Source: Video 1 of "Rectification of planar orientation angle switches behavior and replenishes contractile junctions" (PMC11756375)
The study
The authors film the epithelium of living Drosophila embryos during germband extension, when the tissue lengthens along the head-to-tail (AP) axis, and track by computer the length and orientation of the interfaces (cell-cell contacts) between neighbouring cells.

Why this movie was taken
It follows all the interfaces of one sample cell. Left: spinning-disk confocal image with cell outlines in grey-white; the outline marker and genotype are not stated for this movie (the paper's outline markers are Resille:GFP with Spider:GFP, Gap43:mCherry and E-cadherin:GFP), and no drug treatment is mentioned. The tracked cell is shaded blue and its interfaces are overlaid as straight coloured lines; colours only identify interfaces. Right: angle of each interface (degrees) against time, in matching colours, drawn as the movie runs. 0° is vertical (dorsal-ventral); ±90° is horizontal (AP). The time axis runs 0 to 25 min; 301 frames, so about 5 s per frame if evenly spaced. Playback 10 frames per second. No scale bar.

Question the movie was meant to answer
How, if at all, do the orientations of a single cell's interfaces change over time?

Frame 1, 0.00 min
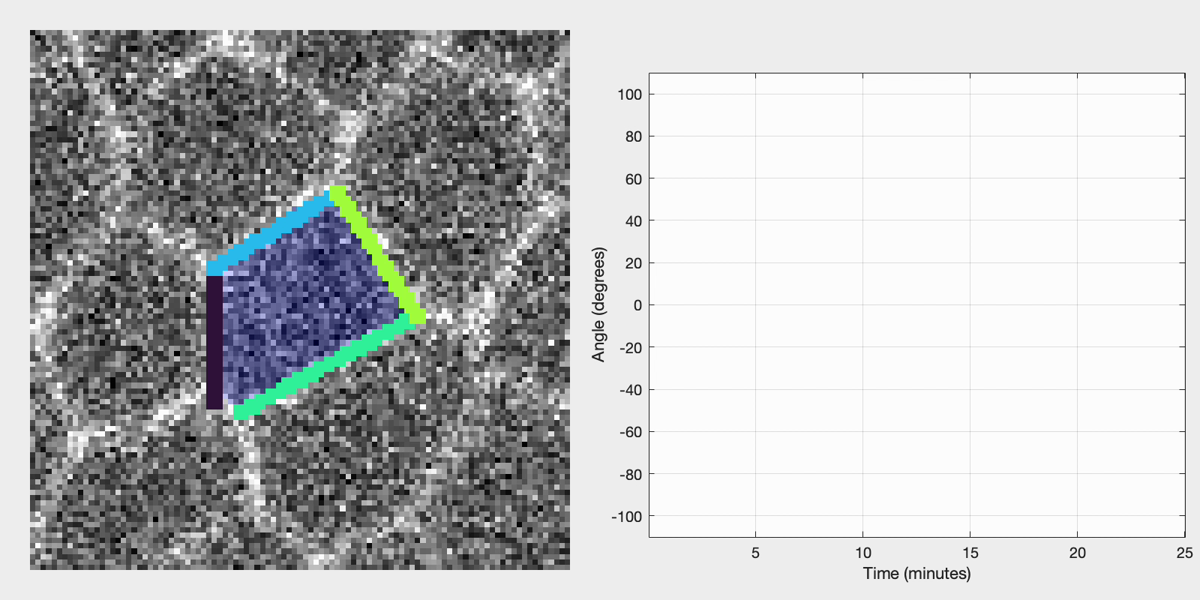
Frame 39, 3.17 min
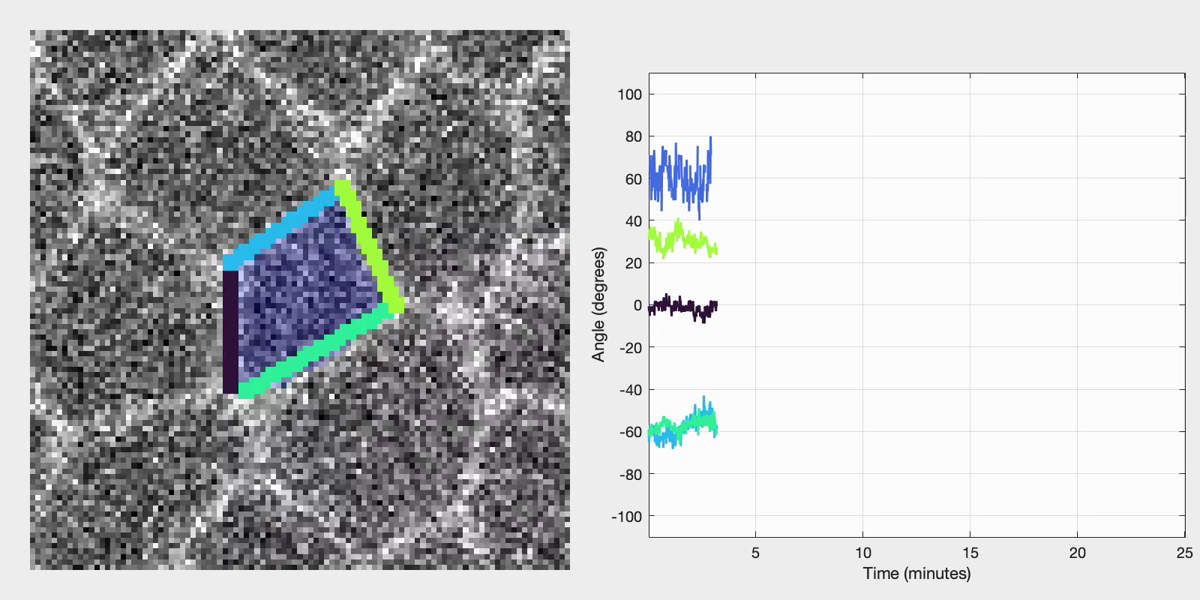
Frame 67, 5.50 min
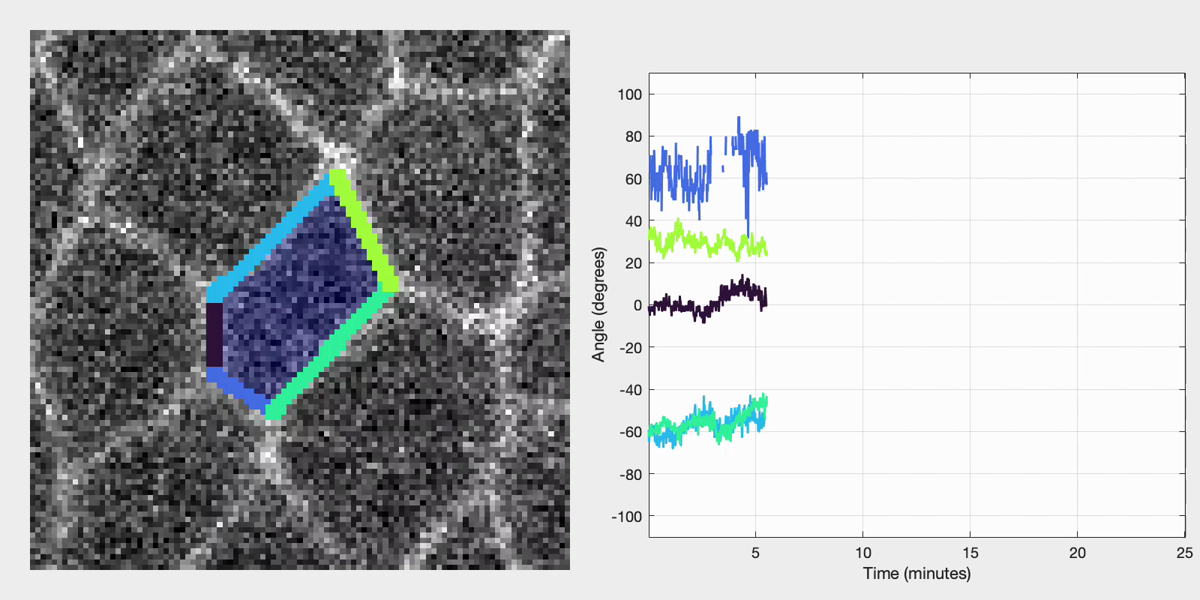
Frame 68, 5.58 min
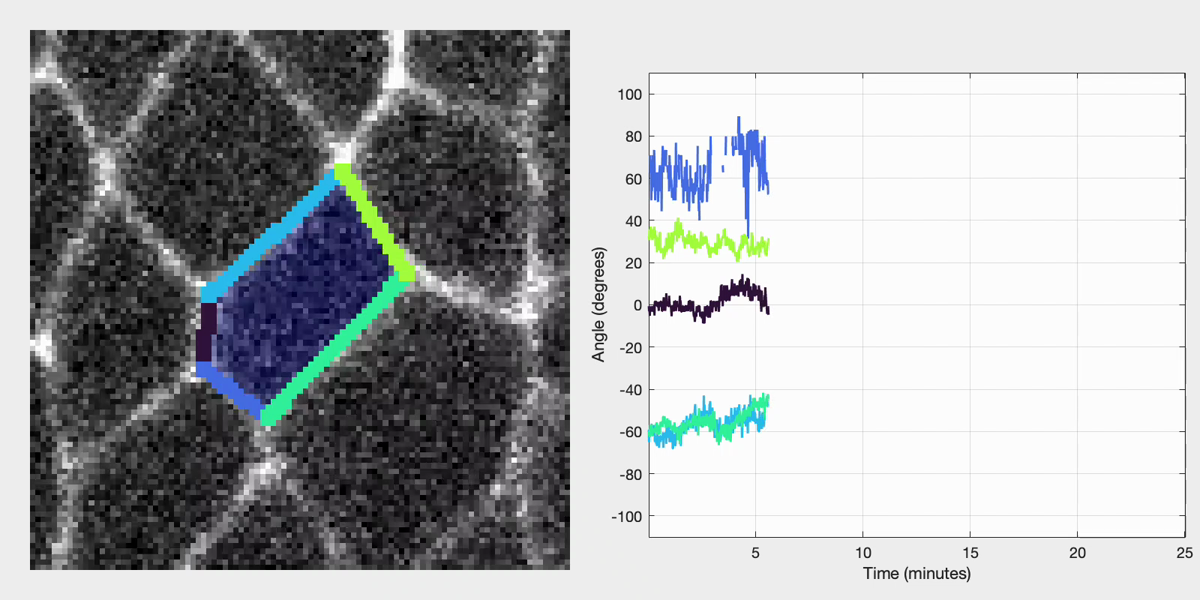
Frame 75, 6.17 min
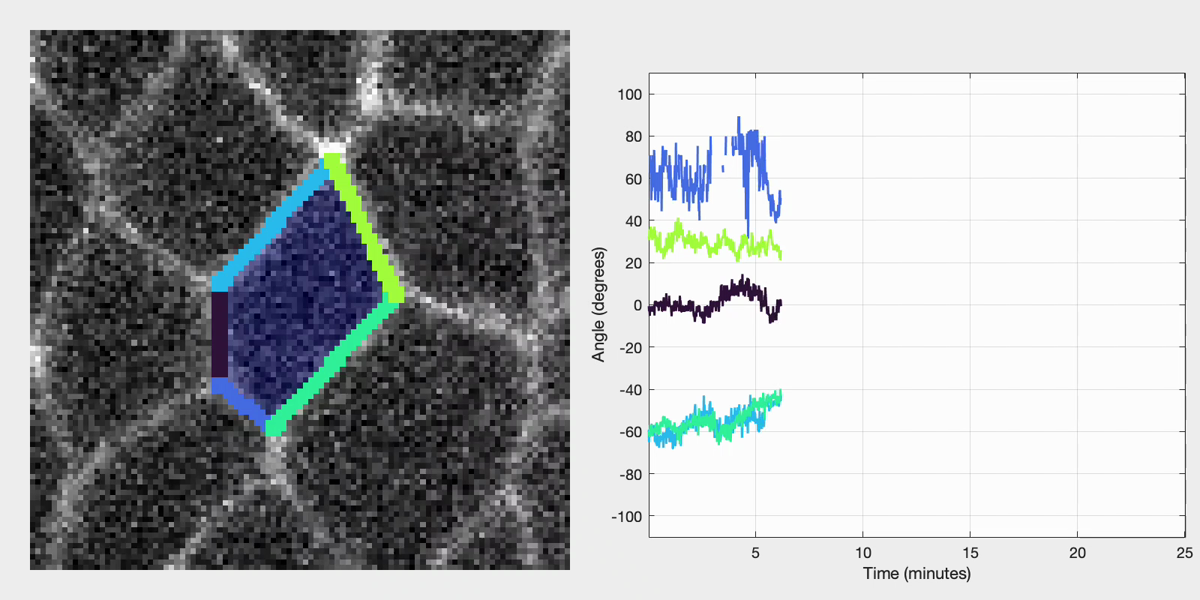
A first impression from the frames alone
Contacts on both sides of vertical converge toward vertical, while the tissue extends along the perpendicular AP axis. Seen: contacts starting near +60, +30 and -60 degrees, and contacts born near -90 and near +55, all drift toward 0. The lower left ends near +20 or below, the upper left near -17, the lower near -33 and the latest established right-hand one near +11. Opposite senses of turning exclude whole-cell rotation as the main cause. The earlier notes report AP extension and DV narrowing of the surrounding tissue, which carried passively would turn tilted contacts toward AP. Inference: an active local process, such as vertex sliding or local contraction, turns contacts against tissue strain. It could keep supplying AP-leaning contacts to the orientation known to be myosin-rich, so that intercalation is not limited to contacts that started vertical.

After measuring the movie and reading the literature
Cell contacts turn upright as the tissue lengthens
In one lengthening fly embryo, tilted cell contacts tend to turn across the direction of stretch, as the source paper already reports; they turn least where the tissue stretches fastest, so tissue stretch seems to oppose the turning, but what drives it was not tested here.

As the fly germband lengthens from head to tail, all 7 tilted contacts that could be followed on the sample cell end closer to the dorsal-ventral direction. Some turn clockwise and others counter-clockwise, so the cell is not simply rotating. A recording discontinuity near 5.5 min does not create the trend. The wider field of the same embryo is less tidy: 1,141 of 1,848 tilted tracks turn toward vertical (62%), 70% on one side of vertical and only 54% on the other.

This is the source paper's headline, with 5,355 contacts, drug tests and myosin measurements. Its own numbers are also a bias: 92 of 291 transverse contacts turned at least 15 degrees toward vertical, 16 away, and 183 hardly turned. The proposed renewal of contractile contacts is the paper's too. Brauns et al. also saw late-collapsing contacts turn into DV alignment.

What remained was whether contacts turn against tissue strain, and whether that needs a local active process. The sample cell lies in Video 4, so strain around it can be measured. The tissue extends along AP and narrows along DV throughout. Lines painted on it would turn away from vertical; 7 of 7 contacts did the opposite. That half of the inference is supported.

I first thought simple geometry might be enough: strain carries cell centres apart along AP, and the contact across the line joining them must turn toward DV. This predicts 4 of 7 final angles well, and contacts do follow their own centre lines (correlation 0.40 within bins). But it demands more turning where strain is greater, and the measurement came out the other way: 1.43, 1.25 and 0.44 degrees per minute from the slowest- to the fastest-straining third. At fixed angle and time, strain opposes turning overall (-0.41, interval -0.77 to -0.11), driven by positive-angle contacts; at negative angles there is no detectable dependence. Location could confound this.

So geometry alone is rejected as sufficient, and the data lean toward turning by local events that strain resists, as the reader and the paper propose. The local cause itself is not seen. These movies have no myosin channel and no perturbation, and I did not relate turning to contraction of adjacent contacts. The paper's inhibitors support an actomyosin requirement, but they also suppress the contractions behind extension (inference). The conclusions cover one embryo. The deciding experiment is to measure turning, local strain and neighbouring contraction together in several normal and myosin-inhibited embryos.

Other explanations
1. Geometry of carried cell centres. For: predicts 4 of 7 Video 1 end angles within about 10 deg (cyan -16 vs -16, lime +4 vs +3, blue +24 vs +18, teal -31 vs -21); contact and own-link rotation correlate 0.40 within bins, shuffled maximum 0.06; 1,252 of 1,848 share the link's sign, against 884 sharing the passive-line sign. Against: 3 of 7 under-predicted (orange, yellow, red); early turning exceeds it (1.10 vs 0.72 at 2-4 min); late turning falls short; fails the strain-dose test. Link and contact share one segmentation, so the 0.40 may be inflated. Sole cause: 10%; partial contribution: about 45%.
2. Passive carriage as lines. Fails in 7 of 7 Video 1 contacts. But it is not absent: regression with the link or the dual gives line coefficients of +0.52 and +0.54, so cells also deform with the tissue (a shared rotation term contributes). My raw correlation of 0.03 hid this.
3. DV elongation of the cell. For: DV/AP rises 1.02 to 1.69 by 7.4 min. Against: falls to 1.10 at 20 min while cyan, blue and orange keep their turn. Partial early role, about 50%.
4. Whole-cell or tissue rotation. Opposite senses; patch rotation -0.1 to +0.65 deg/min. Contacts do respond to local rotation (coefficient 1.4), and it could explain the negative/positive asymmetry. Main cause: under 5%.
5. Artefact. Mid-angle binning limits regression to the mean; contacts over 18 px give 1.06 deg/min (n = 1,494). The splice inflates 4-6 min (3.70). The 0-2 min bin is one-sided (negative +2.00, positive -0.98), and segmentation was not hand-checked. Under 10%.
6. Selection: the sample cell illustrates the trend more cleanly than the field does (7 of 7 vs 62%).

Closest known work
Nearest: PMC11756375 (source, opened): same observation, mechanism proposal and myosin replenishment, with population and drugs. Left as new: only my subtraction of local strain and strain-dose test, in one embryo.
PMC11658770 (Brauns et al., opened in passages): late-collapsing lateral ectoderm contacts, initially AP-leaning, rotate into DV alignment before collapse; separates tension-driven from passive T1s using a dual triangulation. I saw no strain-dose test of contact turning in the passages read.
PMC9940909 (Lefebvre et al., opened in passages): flow rotation deflects junctions while myosin stays near DV; about rotation, not convergence from both sides.
PMC6037471 (vertex sliding, opened in passages): a possible cell mechanism; no turning result in the passages seen.
Farrell et al. 2017: not opened; the source says it noted the same asymmetry and attributed it to sampling bias.

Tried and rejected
Purely geometric account (my first reading): rejected as sufficient by the strain-dose test. Local DV stretch of the neighbourhood: rejected at all three radii. Whole-cell rotation: rejected. Splice as cause: rejected, though it corrupts 4-6 min rates. Automatic overlay measurement of the dark contact failed after about 5.5 min; the plotted trace was used. Videos 2 and 3 as replicates: rejected. One search for contact turning relative to centre lines found only the source, weak evidence of absence.
Could not run: independent embryos, perturbed embryos with strain subtracted, myosin, or turning against contraction of adjacent contacts.

